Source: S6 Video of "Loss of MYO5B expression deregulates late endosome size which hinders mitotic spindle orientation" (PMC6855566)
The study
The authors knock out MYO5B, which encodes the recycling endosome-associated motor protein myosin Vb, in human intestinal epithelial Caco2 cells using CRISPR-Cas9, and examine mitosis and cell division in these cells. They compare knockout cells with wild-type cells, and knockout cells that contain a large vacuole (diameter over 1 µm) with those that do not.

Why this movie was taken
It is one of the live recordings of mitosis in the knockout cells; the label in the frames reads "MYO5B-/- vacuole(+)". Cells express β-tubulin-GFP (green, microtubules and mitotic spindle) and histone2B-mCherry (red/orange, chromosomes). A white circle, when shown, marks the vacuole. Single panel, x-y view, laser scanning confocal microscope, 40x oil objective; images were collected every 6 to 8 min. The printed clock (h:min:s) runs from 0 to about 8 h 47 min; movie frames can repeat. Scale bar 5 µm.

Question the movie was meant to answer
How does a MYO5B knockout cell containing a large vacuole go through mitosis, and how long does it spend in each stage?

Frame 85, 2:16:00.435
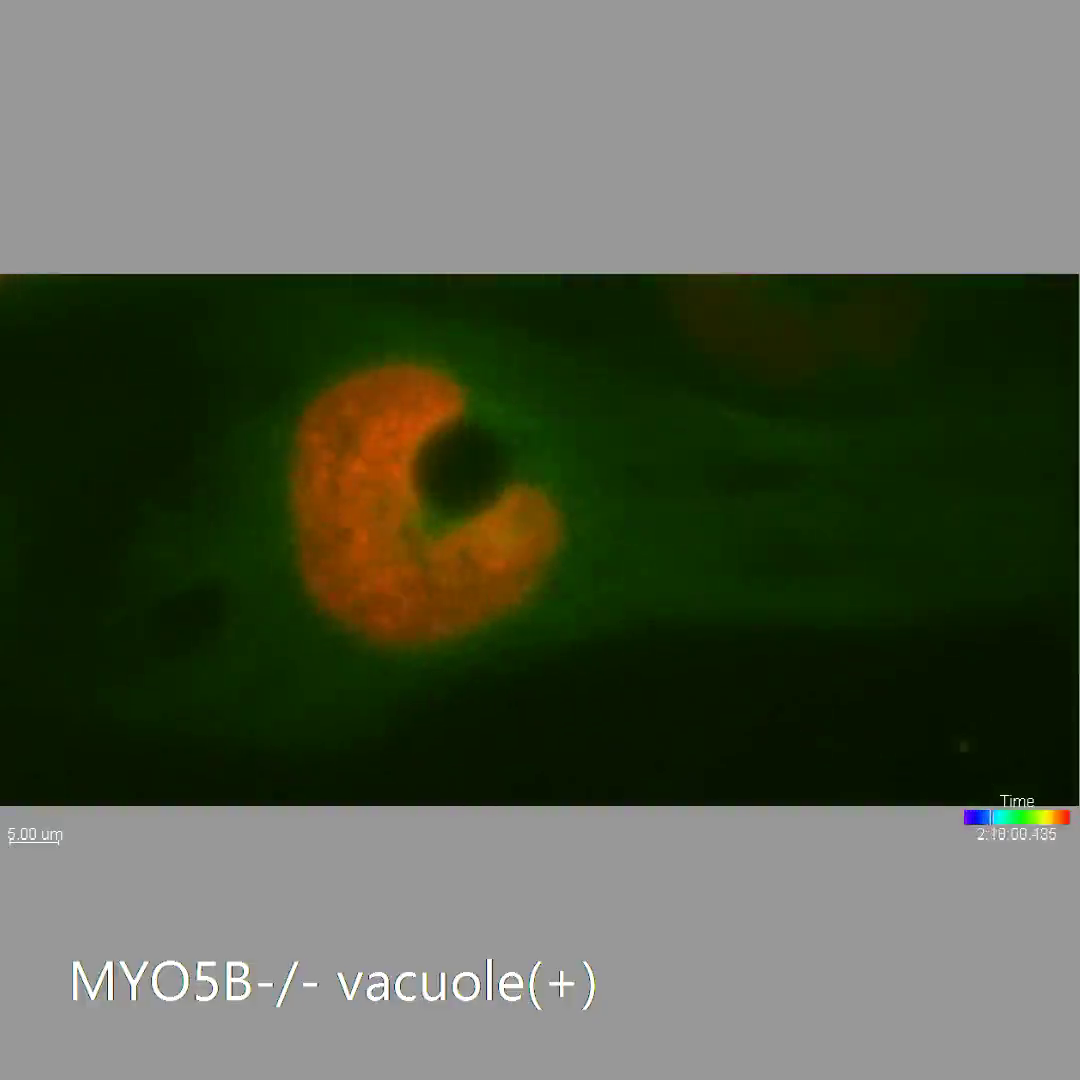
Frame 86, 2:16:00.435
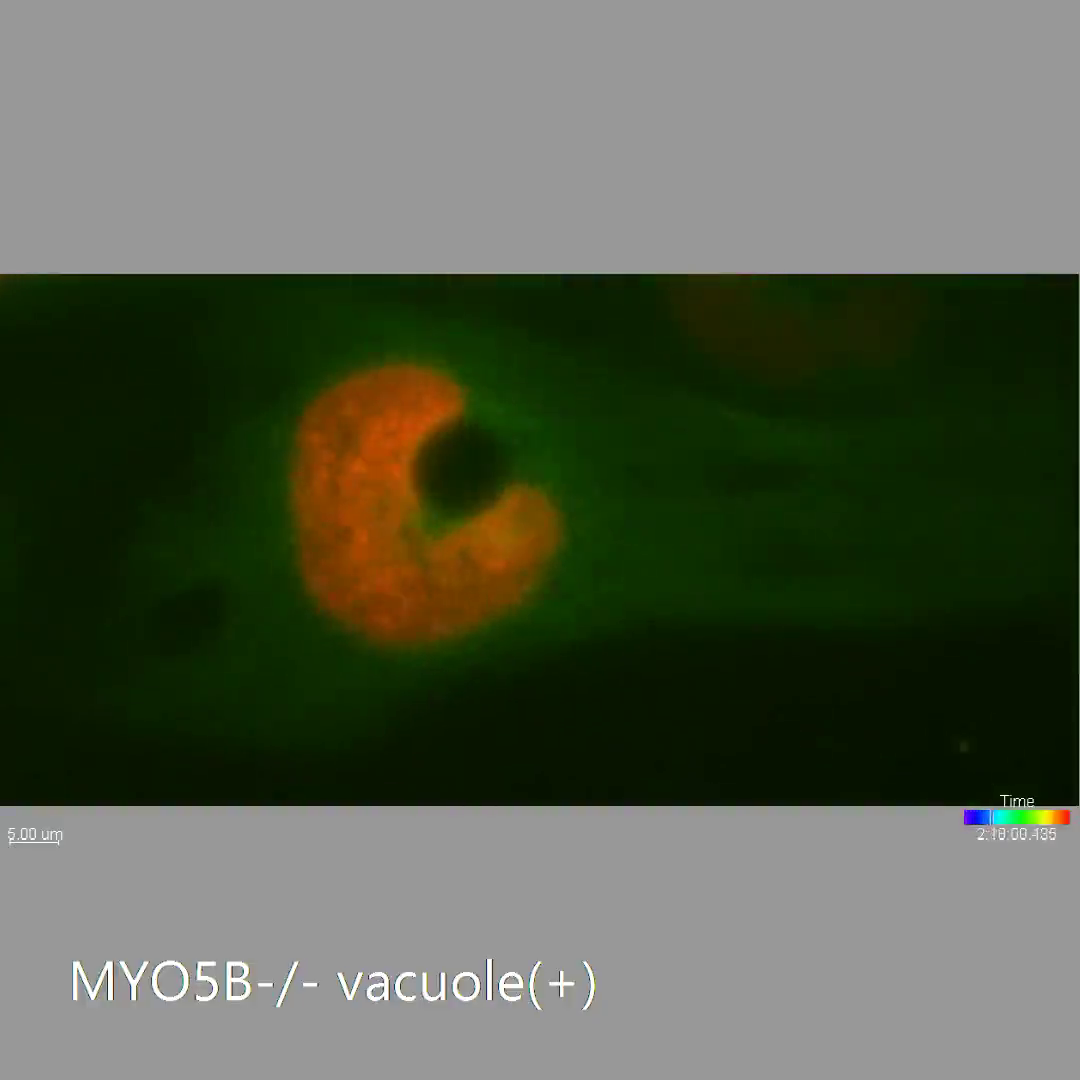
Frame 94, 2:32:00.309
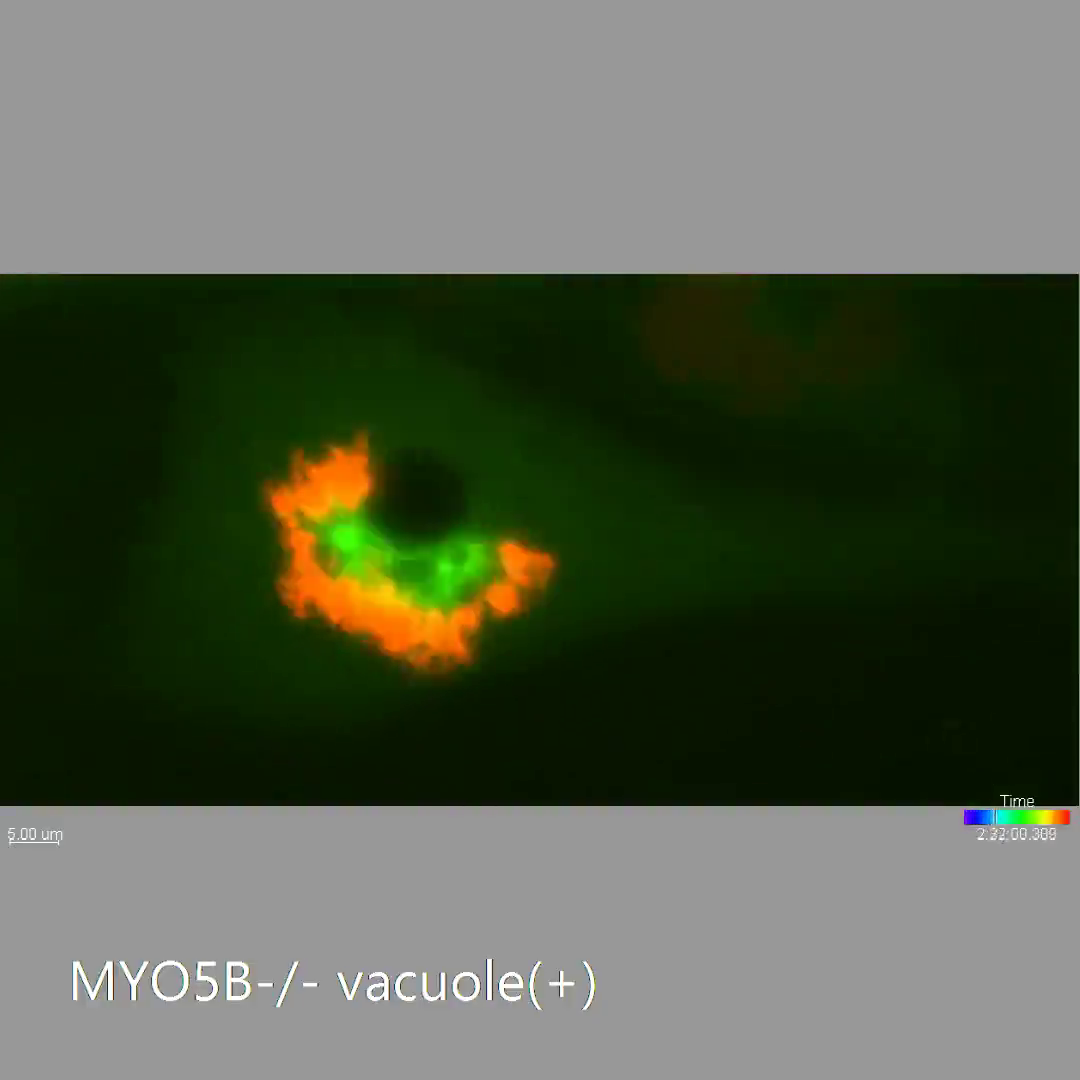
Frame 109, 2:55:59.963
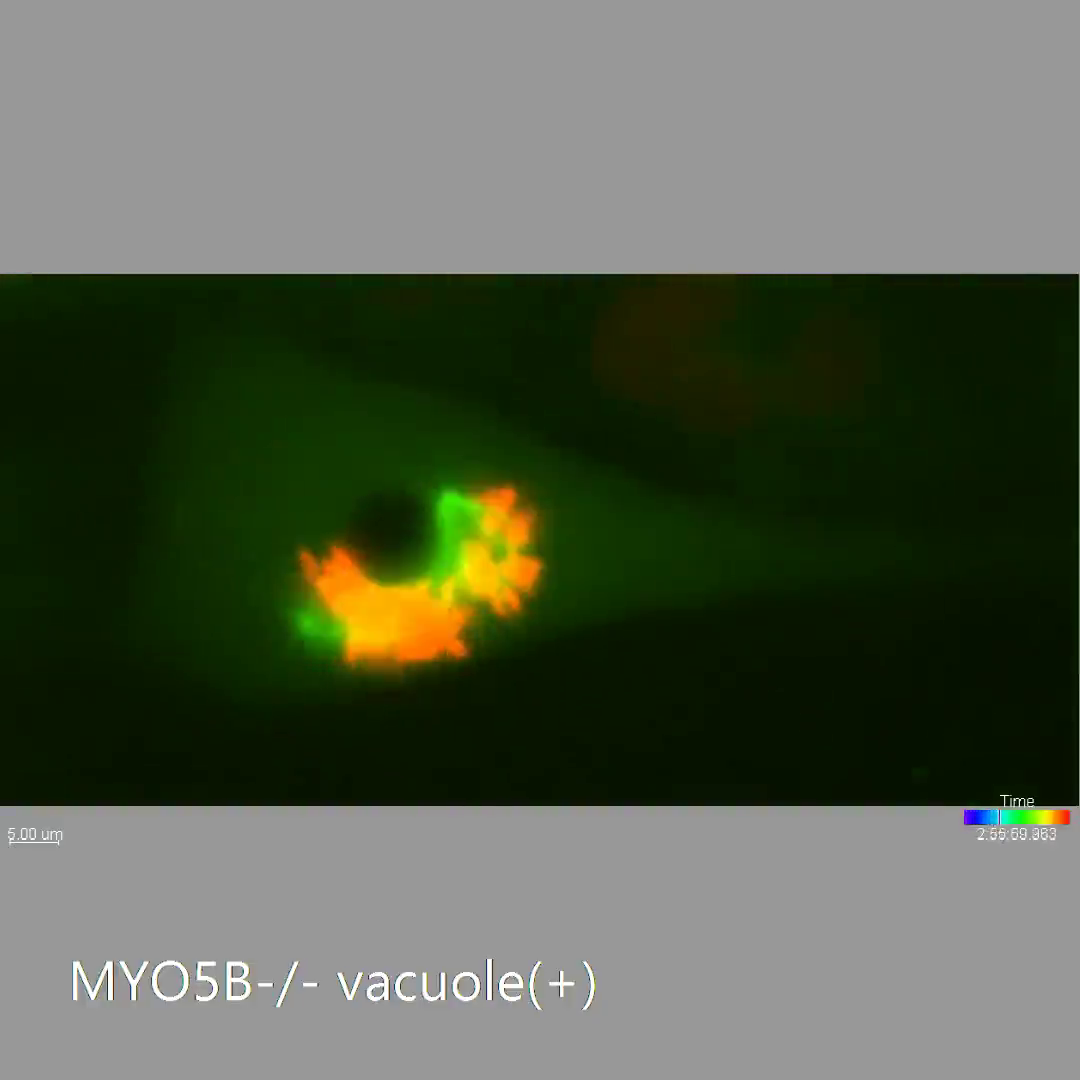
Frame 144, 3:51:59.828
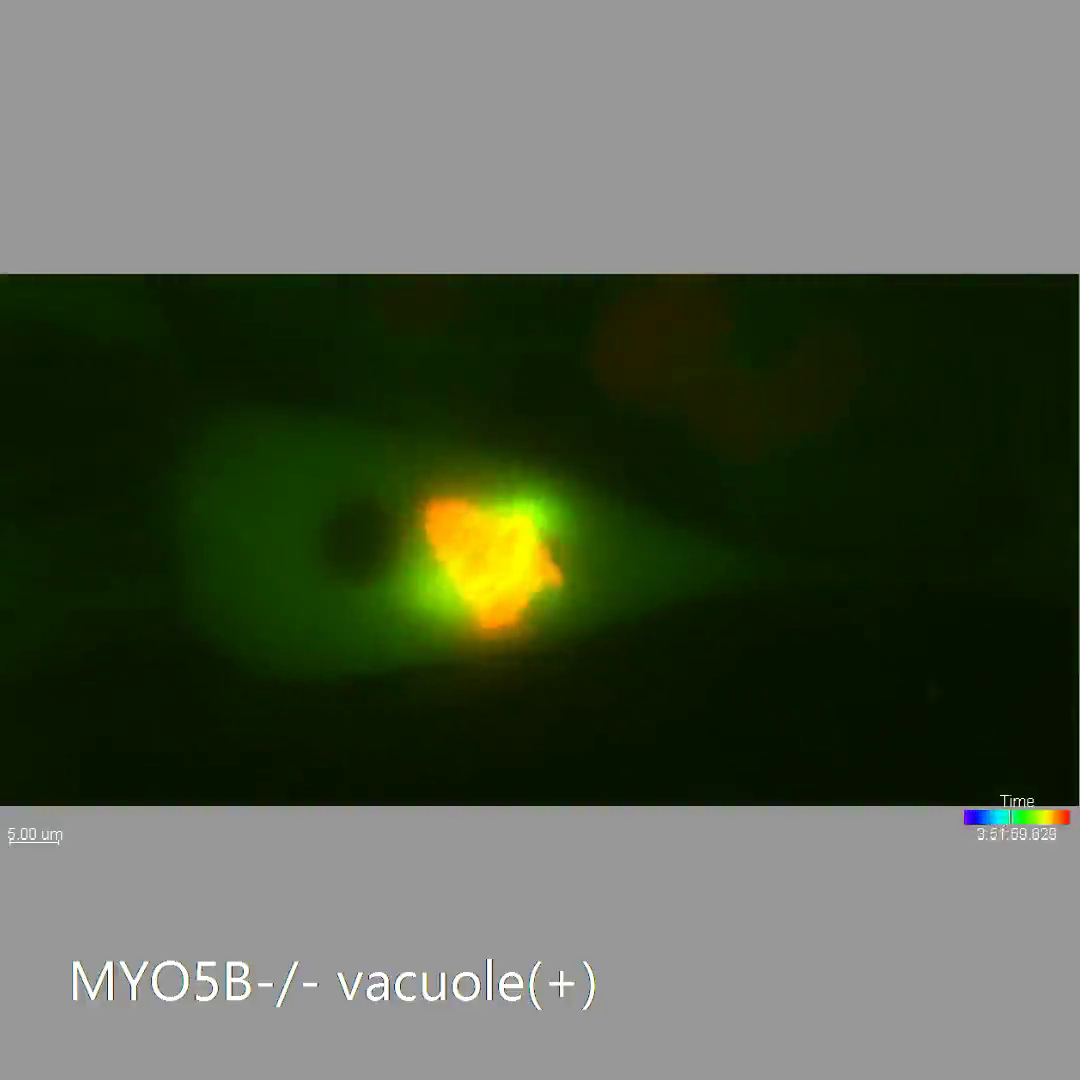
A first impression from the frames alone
Spindle bends around the vacuole, then bypasses it by moving off to one side. Frames: tubulin forms a curved band hugging the vacuole from 2:32 to 2:48; at 2:56 the two main poles are about 19 µm apart with the vacuole on the straight line between them. By about 3:28 the chromosomes and poles have left the vacuole's surface, the poles are later only 12-13 µm apart and their axis no longer crosses it. Inference: the obstruction seems mechanical and transient, and the spindle escapes sideways instead of deforming or splitting the vacuole, which stays round. Long curved poles could favour wrong attachments that persist after escape.

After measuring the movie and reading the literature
Young spindle curves beside a vacuole, then straightens
In one MYO5B knockout cell the young cell-division spindle was bent beside a large vacuole in three successive images, then parted from it and straightened, but whether the vacuole caused the bend is untested and a brief third pole is a rival cause.

What could not be tested comes first. There is no depth information, no centrosome or kinetochore label and no vacuole replacement, so cause is open. The count is one cell: neither of the two other vacuole movies shows a spindle wrapped round a vacuole.

When this cell entered mitosis its vacuole lay in a deep cleft of the nucleus, and the first tubulin foci lit up beside it. By eye the young spindle curves along the vacuole from 2:32. By measurement the bend is confined to three images, 2:48-3:04, when the tubulin route between the main poles was 14-24% longer than the straight line; elsewhere it was within 5%. In the same three images the pole-to-pole line crossed the vacuole, off-centre. The chromosomes lay 0.28-0.30 spindle lengths to one side, still 0.25 at 3:12, and 0.07 by 3:28.

Several measurements go against the first reading. Vacuole and chromosomes moved apart by similar amounts while a neighbouring nucleus stayed still, so the spindle did not simply slip away. Shrinking pole separation is no sign of escape, because a knockout cell without a marked vacuole went from 20.2 to 14.5 µm. The tubulin route stayed 1-3 µm off the fitted rim, and the vacuole may have flattened slightly. At 2:32-2:40 the chromosome offset (0.18, 0.16) was no larger than in that control. Wild-type prometaphase chromosomes are also C-shaped. A third tubulin focus at 3:04-3:20, which then merged, makes a brief three-poled spindle a serious rival or partner.

The source paper already proposes physical hindrance by these giant endosomes and plots metaphase spindles moving away from them. Its stills of this same cell jump from 0 min to 1 h 20 min and skip the bent stage. It also reports unchanged mean metaphase time in vacuolated cells that divide, which weighs against a general delay. Pole merging that leaves wrong attachments is known in colorectal cancer cells; applying it to the stray chromosomes seen later here is inference.

I favour exclusion by a vacuole trapped where the spindle formed, at about 55%, with a transient extra pole probably present. What is new is small: an earlier stage of a known effect, in one cell. Three-dimensional imaging with pole and kinetochore markers, and scoring cleft vacuoles against later arrest in many cells, would decide it.

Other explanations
1. Transient multipolar spindle as main cause of the bend (about 30%; about 60% that a real third pole existed). For: two right-hand foci at 2:32-2:40; a third focus at 3:04-3:20 that then merges; two arms of a tripolar spindle look like one bent spindle. Against: the concave side faces the vacuole, and the bend peaks at 2:48, before the third focus is clear. Both can be true, and the large nucleus (if the movie bar is right) would fit extra centrosomes.
2. Ordinary prometaphase (about 10%). For: one-sided C-shaped chromosomes in WT S1 and pole shortening in S2. Against: larger offset here. With two control cells this margin is weak.
3. Projection: vacuole above or below the axis (about 5% as the whole story; not excluded). For: single plane, vacuole contrast falls from about 0.6 to 0.35 after 3:12. Against: dark disc with chromosomes and tubulin ending near its edge in the same plane at 2:24-3:04.
4. Sideways escape by the spindle alone: against it, both parts move.
5. Drift, repeated frames or compression: rejected; neighbouring nucleus stationary, change spans distinct images.

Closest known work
PMC6855566 (source; opened): nearest. Same cell and vacuoles, spindle moving relative to the vacuole, physical hindrance proposed. Left as new: the bent prometaphase stage and brief third focus in one cell.
PMC2719800 (opened, passages): multipolar prometaphases in colorectal cancer cells become bipolar by pole coalescence and leave merotelic attachments. Matches the third focus and proposed consequence; no vacuole.
Search abstracts only, not opened: PMC3509025 (transient spindle-geometry defects cause segregation errors); PMC9066052 (endomembranes round misaligned chromosomes delay mitosis); PMC3538680 (Chlamydia and multipolar spindles by centrosome amplification); PMC9561781 (lipid droplets as microtubule organising centres); PMC10936824 (spindle poles fracture under compression).
Seven title-and-abstract searches found no paper on a spindle bending round a vacuole; this is a limited search.

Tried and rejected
Frame repeats and drift as cause. Raw green alone: chromosomes bleed in, so red was subtracted at 0.3, 0.45 and 0.6. Pole shortening as a sign of escape: rejected by S2. Perfectly round vacuole and spindle-only motion: not supported. Empty straight line as proof of exclusion: withdrawn, confounded by red subtraction. Path/line ratio was not run on controls because their chromosomes are saturated; chromosome offset was used instead. Starting points for poles were chosen by hand and refined to local peaks, except in S1 (placed by hand only) and the a check main series (taken from the peak lists). S1 scale bar could not be read, so only a ratio is given.

